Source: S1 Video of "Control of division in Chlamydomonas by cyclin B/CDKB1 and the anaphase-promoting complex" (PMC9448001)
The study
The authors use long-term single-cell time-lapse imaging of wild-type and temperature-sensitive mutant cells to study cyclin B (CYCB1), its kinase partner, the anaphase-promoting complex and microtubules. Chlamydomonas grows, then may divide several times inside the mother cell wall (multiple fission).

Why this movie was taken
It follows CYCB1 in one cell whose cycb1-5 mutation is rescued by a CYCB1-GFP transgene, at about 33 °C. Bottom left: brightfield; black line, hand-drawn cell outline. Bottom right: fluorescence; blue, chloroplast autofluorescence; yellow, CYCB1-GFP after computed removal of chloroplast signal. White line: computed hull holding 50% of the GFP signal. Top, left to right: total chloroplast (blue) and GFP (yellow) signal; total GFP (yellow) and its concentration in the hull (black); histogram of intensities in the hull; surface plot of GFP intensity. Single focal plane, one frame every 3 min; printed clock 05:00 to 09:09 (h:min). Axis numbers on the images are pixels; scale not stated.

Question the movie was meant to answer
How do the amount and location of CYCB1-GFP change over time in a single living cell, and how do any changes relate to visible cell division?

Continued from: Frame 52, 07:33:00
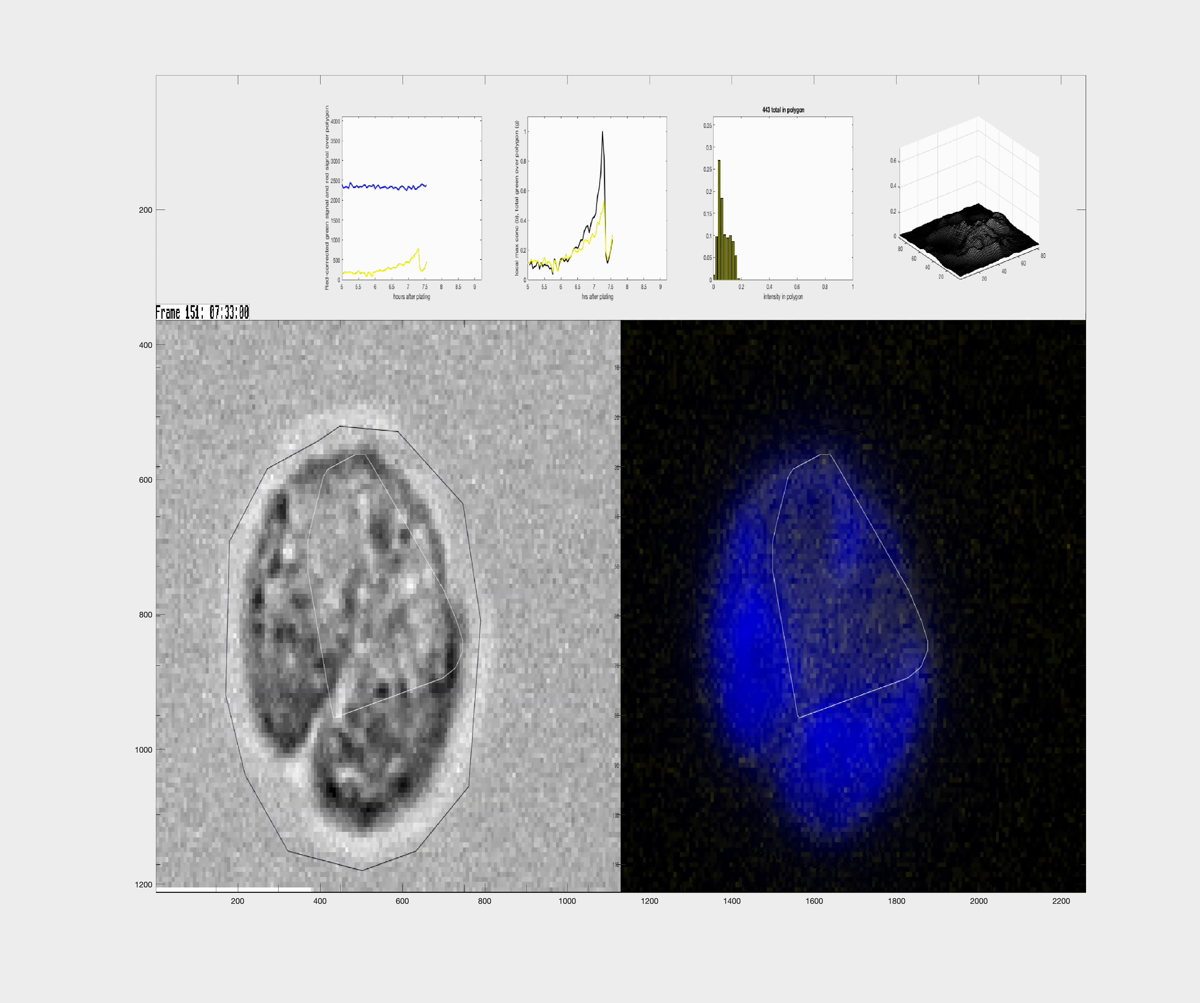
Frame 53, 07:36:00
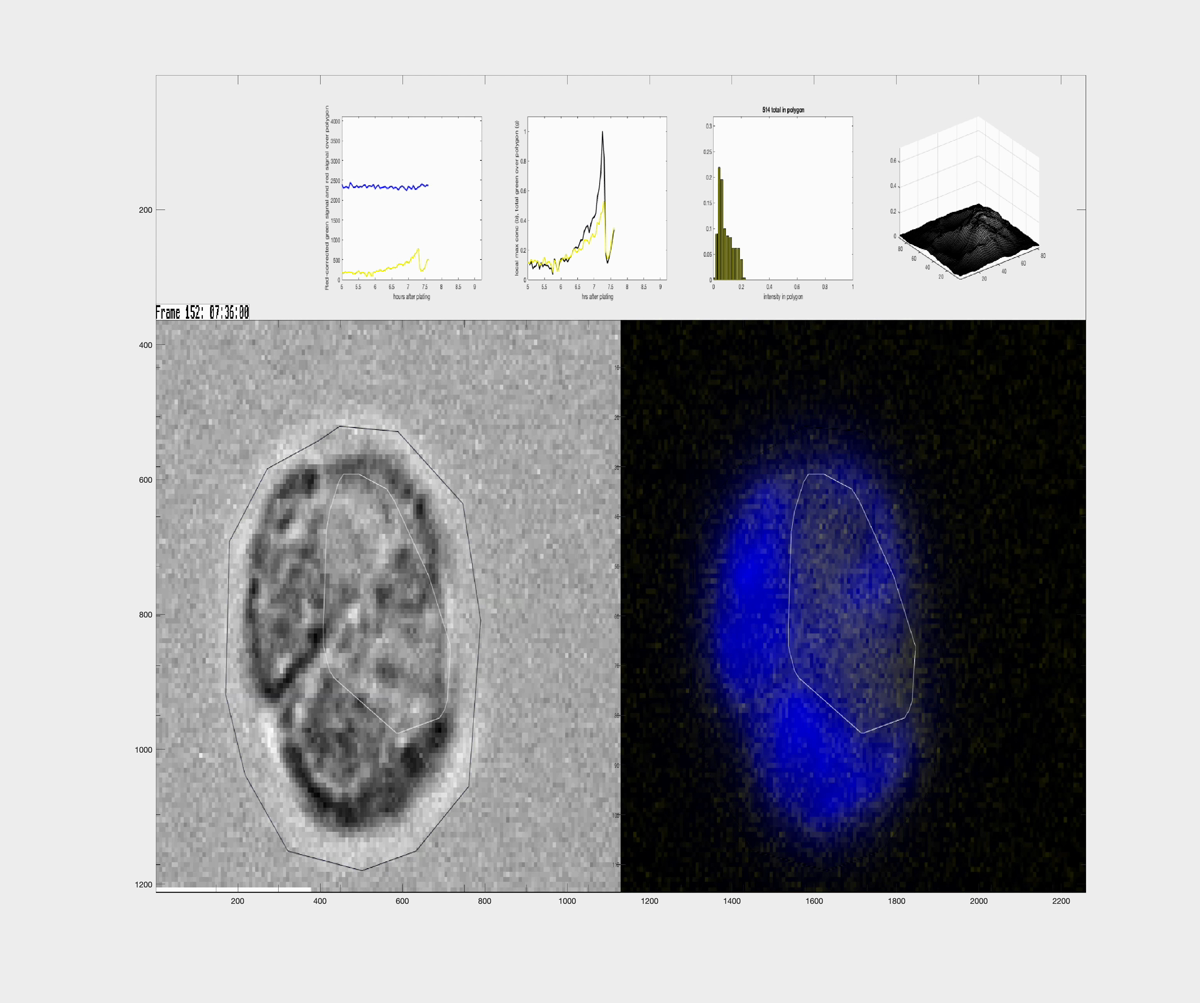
Both daughters are probably still heading into a second division round, as CYCB1 keeps accumulating. Total CYCB1-GFP rises for a third successive time point, to roughly 70% of its first peak, while chloroplast autofluorescence stays level. This strengthens the case for renewed net synthesis over background from shifting chloroplasts. Hull concentration rises in step with the total. Intensities extend slightly higher but the mound stays low and broad, unlike the compact pool before the first division, so CYCB1 is returning before it visibly concentrates in nuclei.

The daughters keep turning against each other: one shifts anteriorly and the cleft tilts further, as expected of two separate protoplasts inside one wall. A pale line continues obliquely from the cleft toward the opposite flank. If it is the cleavage plane, the hull spans chloroplast-poor cytoplasm of both daughters. Paler patches on either side might be nuclei, but neither has a distinct CYCB1 focus. No second furrow is evident.

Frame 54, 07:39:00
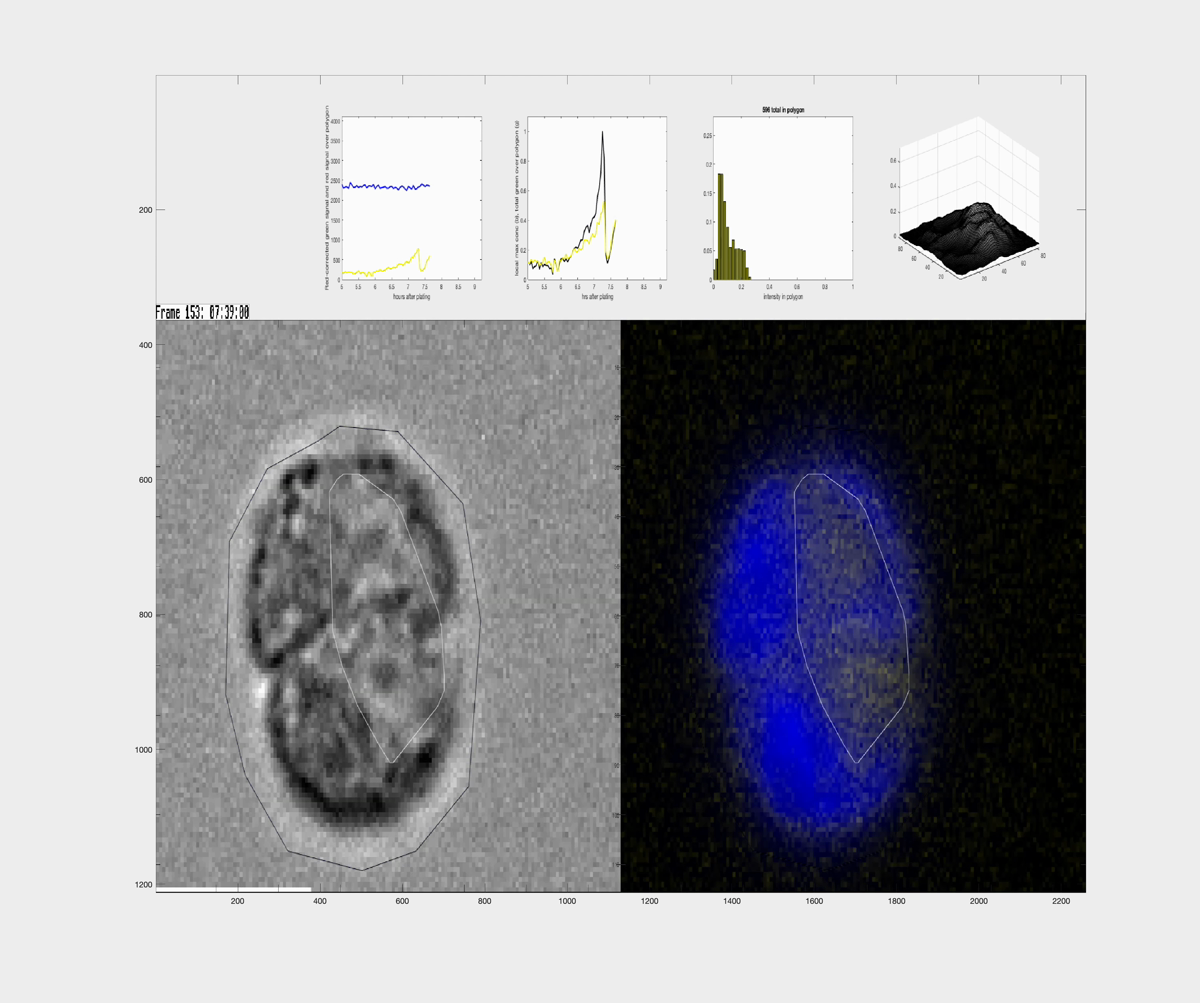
The daughters are still building up CYCB1, and it is now beginning to gather, probably in the nucleus of the more basal daughter. Total CYCB1-GFP rises about 15%, its fourth successive increase, with autofluorescence level. Part of the broad mound sharpens into a patch over a pale, chloroplast-poor area surrounding a round dark body. This looks like a re-formed nucleus with its nucleolus; a pyrenoid is less likely there because it should lie within chloroplast. A weaker haze occupies the clear cytoplasm of the other daughter, so its nucleus may lag or lie out of focus. The single hull spans both pools, so its concentration, still rising in step with the total, underestimates any local gathering.

A notch has appeared on the flank opposite the original cleft, supporting the oblique line as the cleavage plane between two separate protoplasts. No second-round furrow or CYCB1 loss is evident, so the daughters are probably before their next anaphase.

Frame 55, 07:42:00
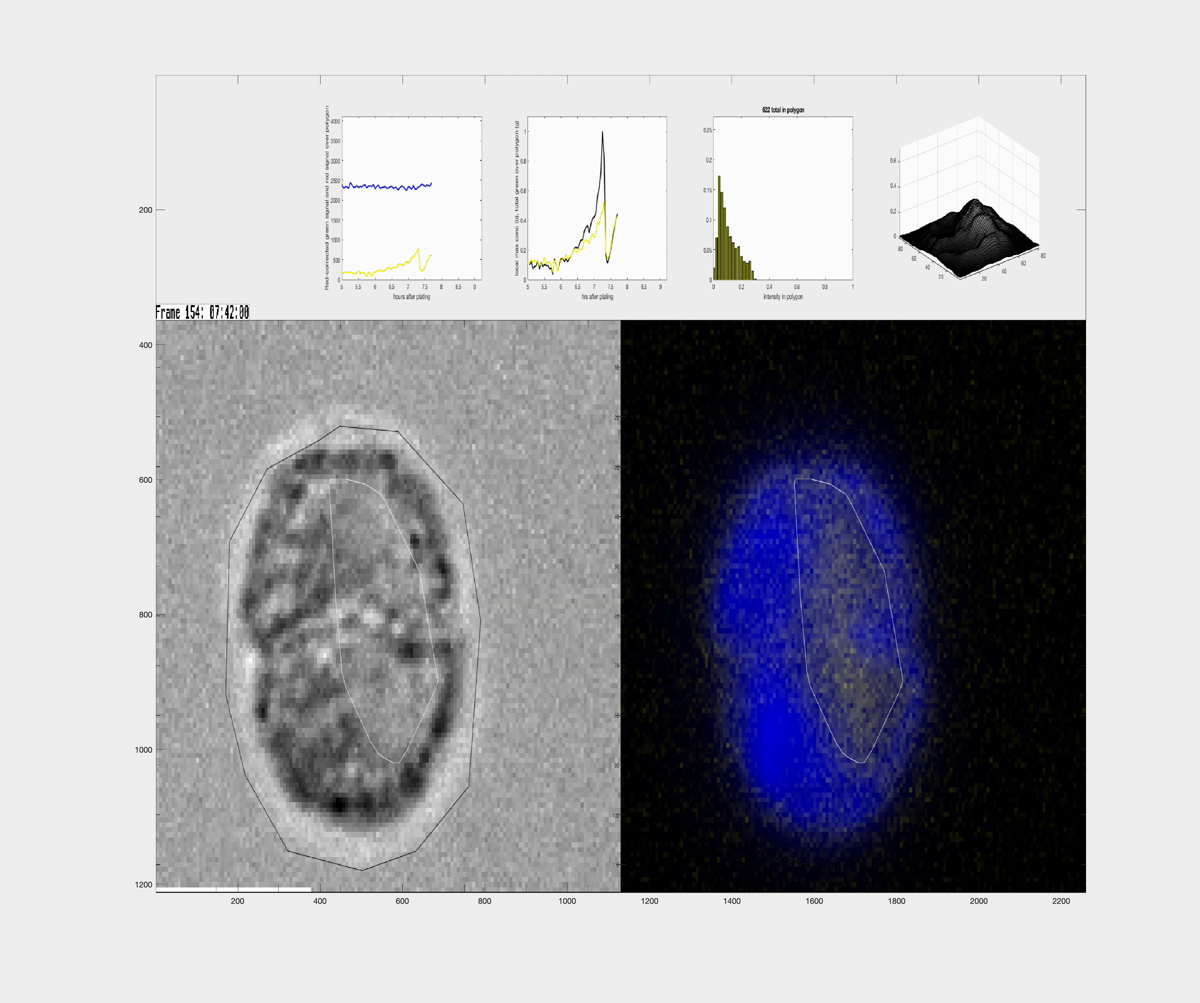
Both daughters are now gathering CYCB1 into separate pools, probably in and around their nuclei, as they approach a second mitosis. The broad mound resolves into a taller peak and a lower one. The stronger pool lies in the more basal daughter, and the anterior daughter's haze has become a clearer patch beside its chloroplast. Total CYCB1-GFP rises only about a tenth, with autofluorescence level, while the hull narrows and its brightest pixels extend slightly. Accumulation therefore continues, now with some concentration, although the hull still spans two cells and neither pool is yet as compact as the one before the first division.

Each pool overlies smooth, chloroplast-poor cytoplasm. The round dark body I called a nucleolus is no longer distinct. It may have dispersed as mitosis nears, but because the surrounding texture changed too, rotation out of focus is equally likely, and that identification is now weaker.

The cleavage plane looks more transverse, with notches on both flanks, so the daughters are still reorienting. No second furrow or CYCB1 loss is evident.

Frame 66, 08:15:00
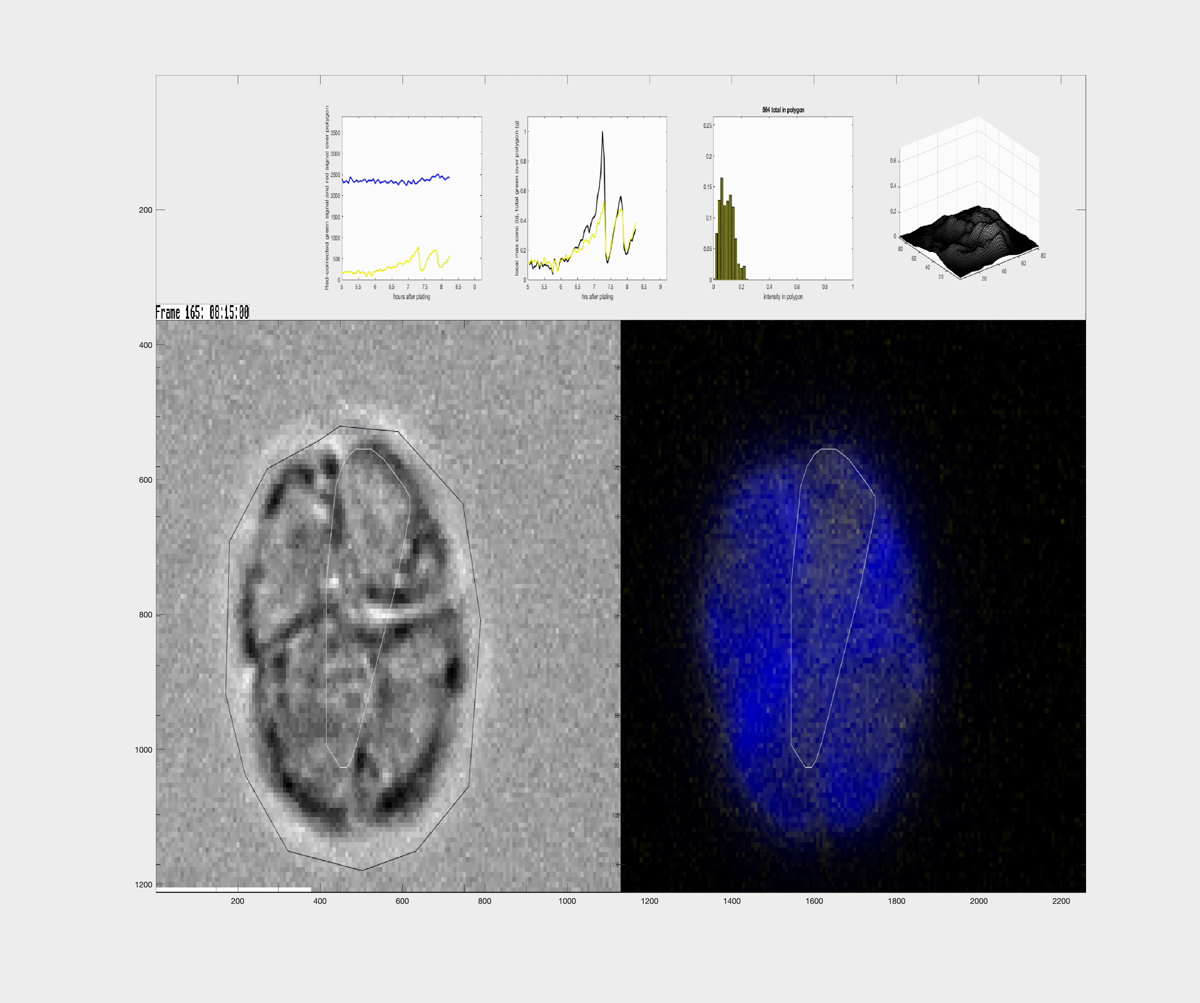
The two daughters complete a second mitotic round and become four cells, which are probably already preparing a third. CYCB1 gathers into two compact pools by about 07:48, and the stronger one fills a smooth, rounded body in the basal daughter, supporting my nuclear reading. At 07:51 both pools spread and flatten while the total falls by less than a tenth, repeating the redistribution seen just before the first loss. Both pools have gone by 07:54, when new notches appear at both poles, so furrowing again accompanies CYCB1 loss. The near-simultaneous loss suggests the sisters share timing, probably activating the anaphase-promoting complex together.

The new furrows deepen roughly perpendicular to the first cleavage plane. Total CYCB1-GFP peaks at about nine-tenths of its first maximum, and the pools are most compact 33 minutes after the first one was, but the cyclin is now shared between two cells. Hull concentration reaches only about half its first peak, though the hull spans both daughters.

From a low near 08:00, total CYCB1 roughly doubles by 08:15, far outpacing any change in autofluorescence. The new cyclin is diffuse and no third furrow is evident, so a third division is likely but not yet shown.

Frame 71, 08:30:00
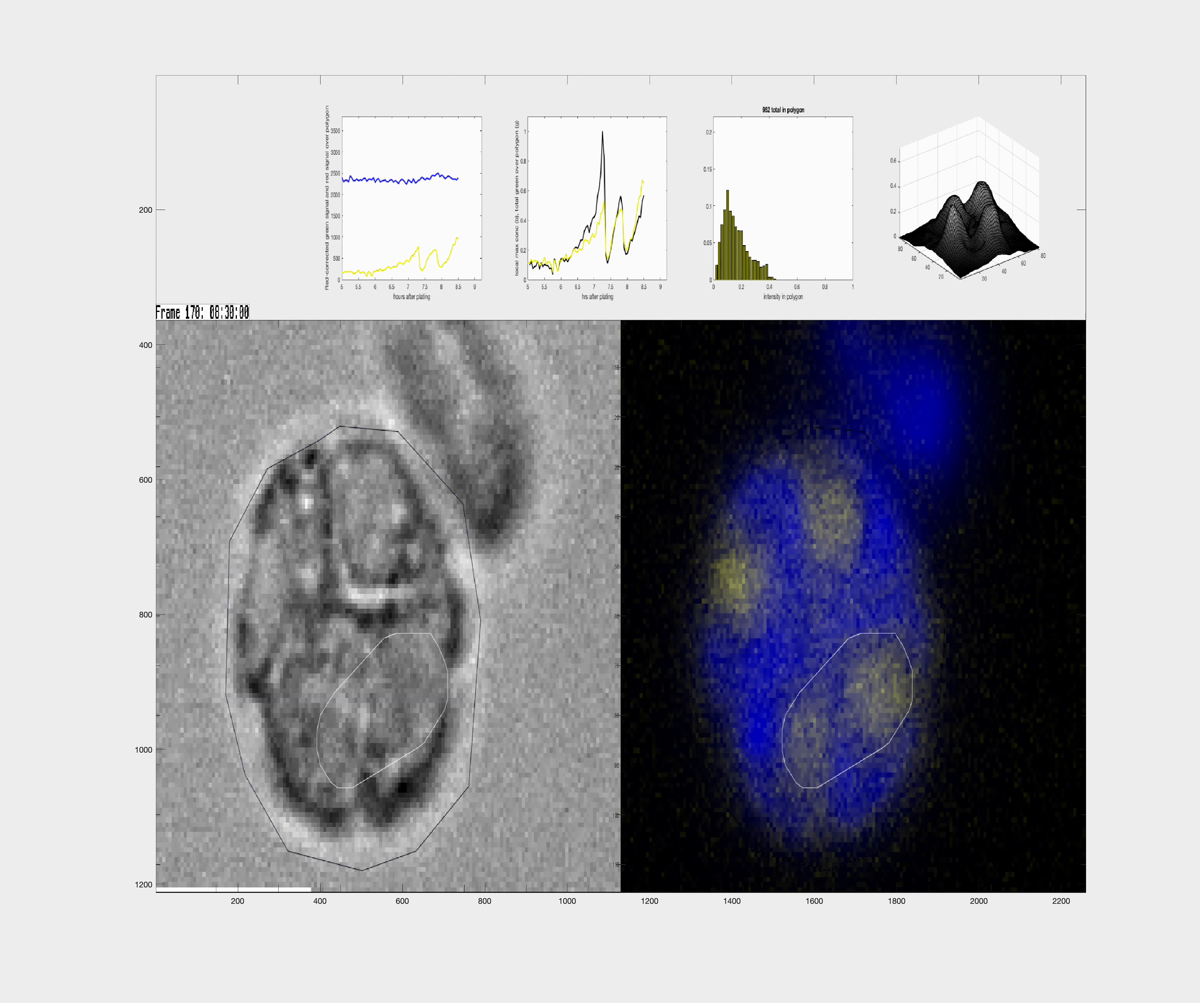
All four cells are now loading CYCB1, probably into their nuclei, so each appears to be preparing a third mitosis. What was diffuse cyclin resolves into four separate pools over chloroplast-poor regions: the two anterior cells show theirs first, the basal pair later. One anterior pool sharpens abruptly in the last 3 minutes into the most compact focus, while one basal pool stays faint, from a lag or from lying out of focus.

Total CYCB1-GFP rises by about three-quarters, passing its first peak by about a quarter, although each cell holds only a share. Autofluorescence stays level, so the out-of-focus neighbour that has arrived alongside adds little. Hull concentration only matches its second peak, but the hull encloses the basal pair and misses the brightest pool.

No pool has collapsed and no third furrow is evident, so destruction through the anaphase-promoting complex has probably not begun. At 42 minutes after the second peak, this cycle is already longer than the previous 33-minute one.

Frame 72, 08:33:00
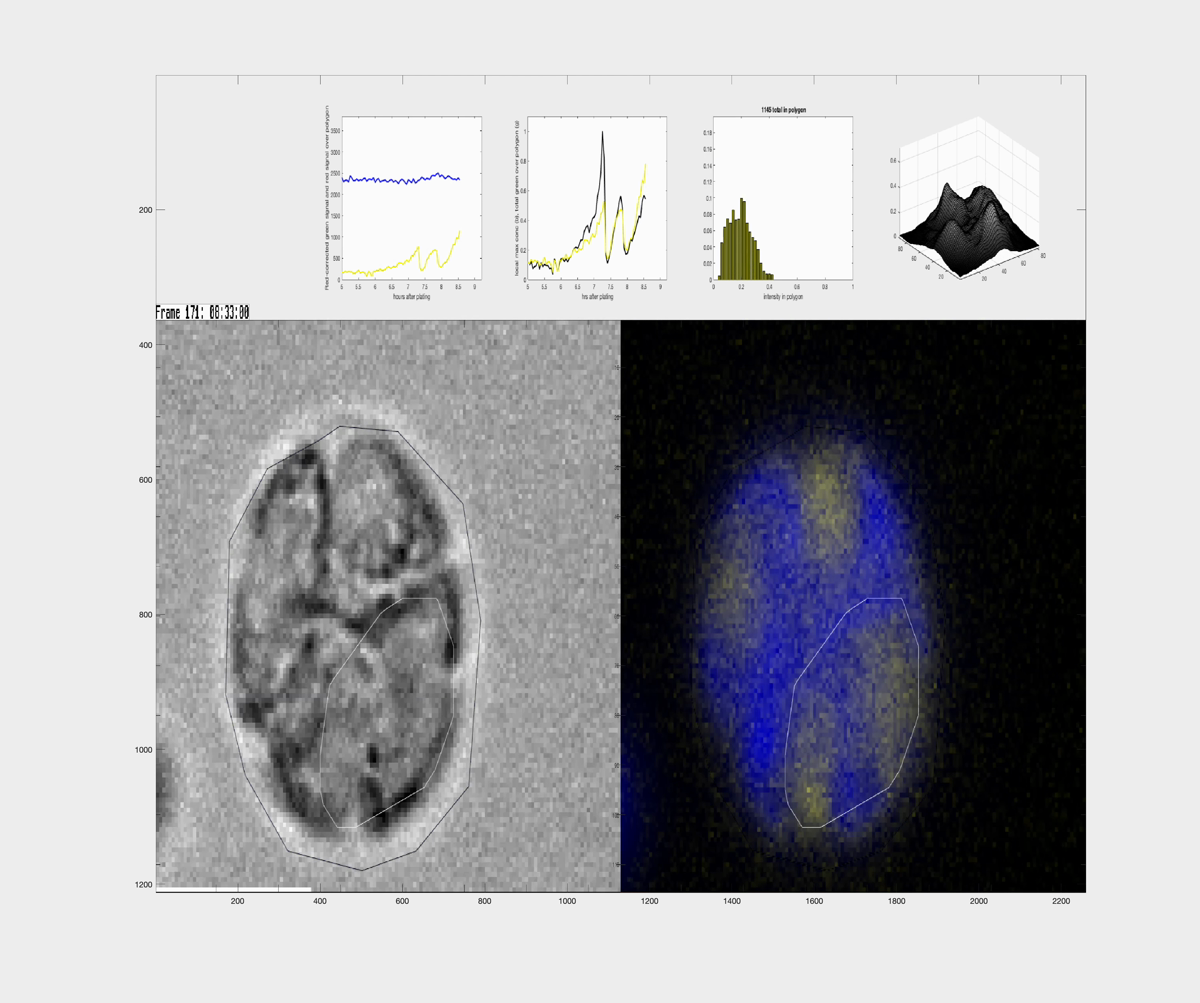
The four cells are still accumulating CYCB1 together, and most of their pools are now spreading, as happened just before CYCB1 loss in both earlier rounds. Total CYCB1-GFP climbs by roughly 15%, to its highest level yet, with autofluorescence level and the neighbouring cell gone, so that neighbour was not driving the rise.

Within that total, the anterior flank cell's compact focus, the sharpest at 08:30, fades to a diffuse haze, and one basal pool spreads along its flank. These cells may be at the spindle stage and nearing anaphase, although rotation out of focus could also dim them. The other anterior cell's pool strengthens and elongates toward the pole. The formerly faint basal partner now forms a small focus near the basal pole, so that cell was probably slightly behind or out of focus. The cells may therefore differ by a few minutes, but one focal plane cannot show how far they are out of step.

The hull still encloses only the basal pair, and widens; its flat concentration therefore misses the anterior changes. No third furrow is clear, so net synthesis still outpaces destruction overall.

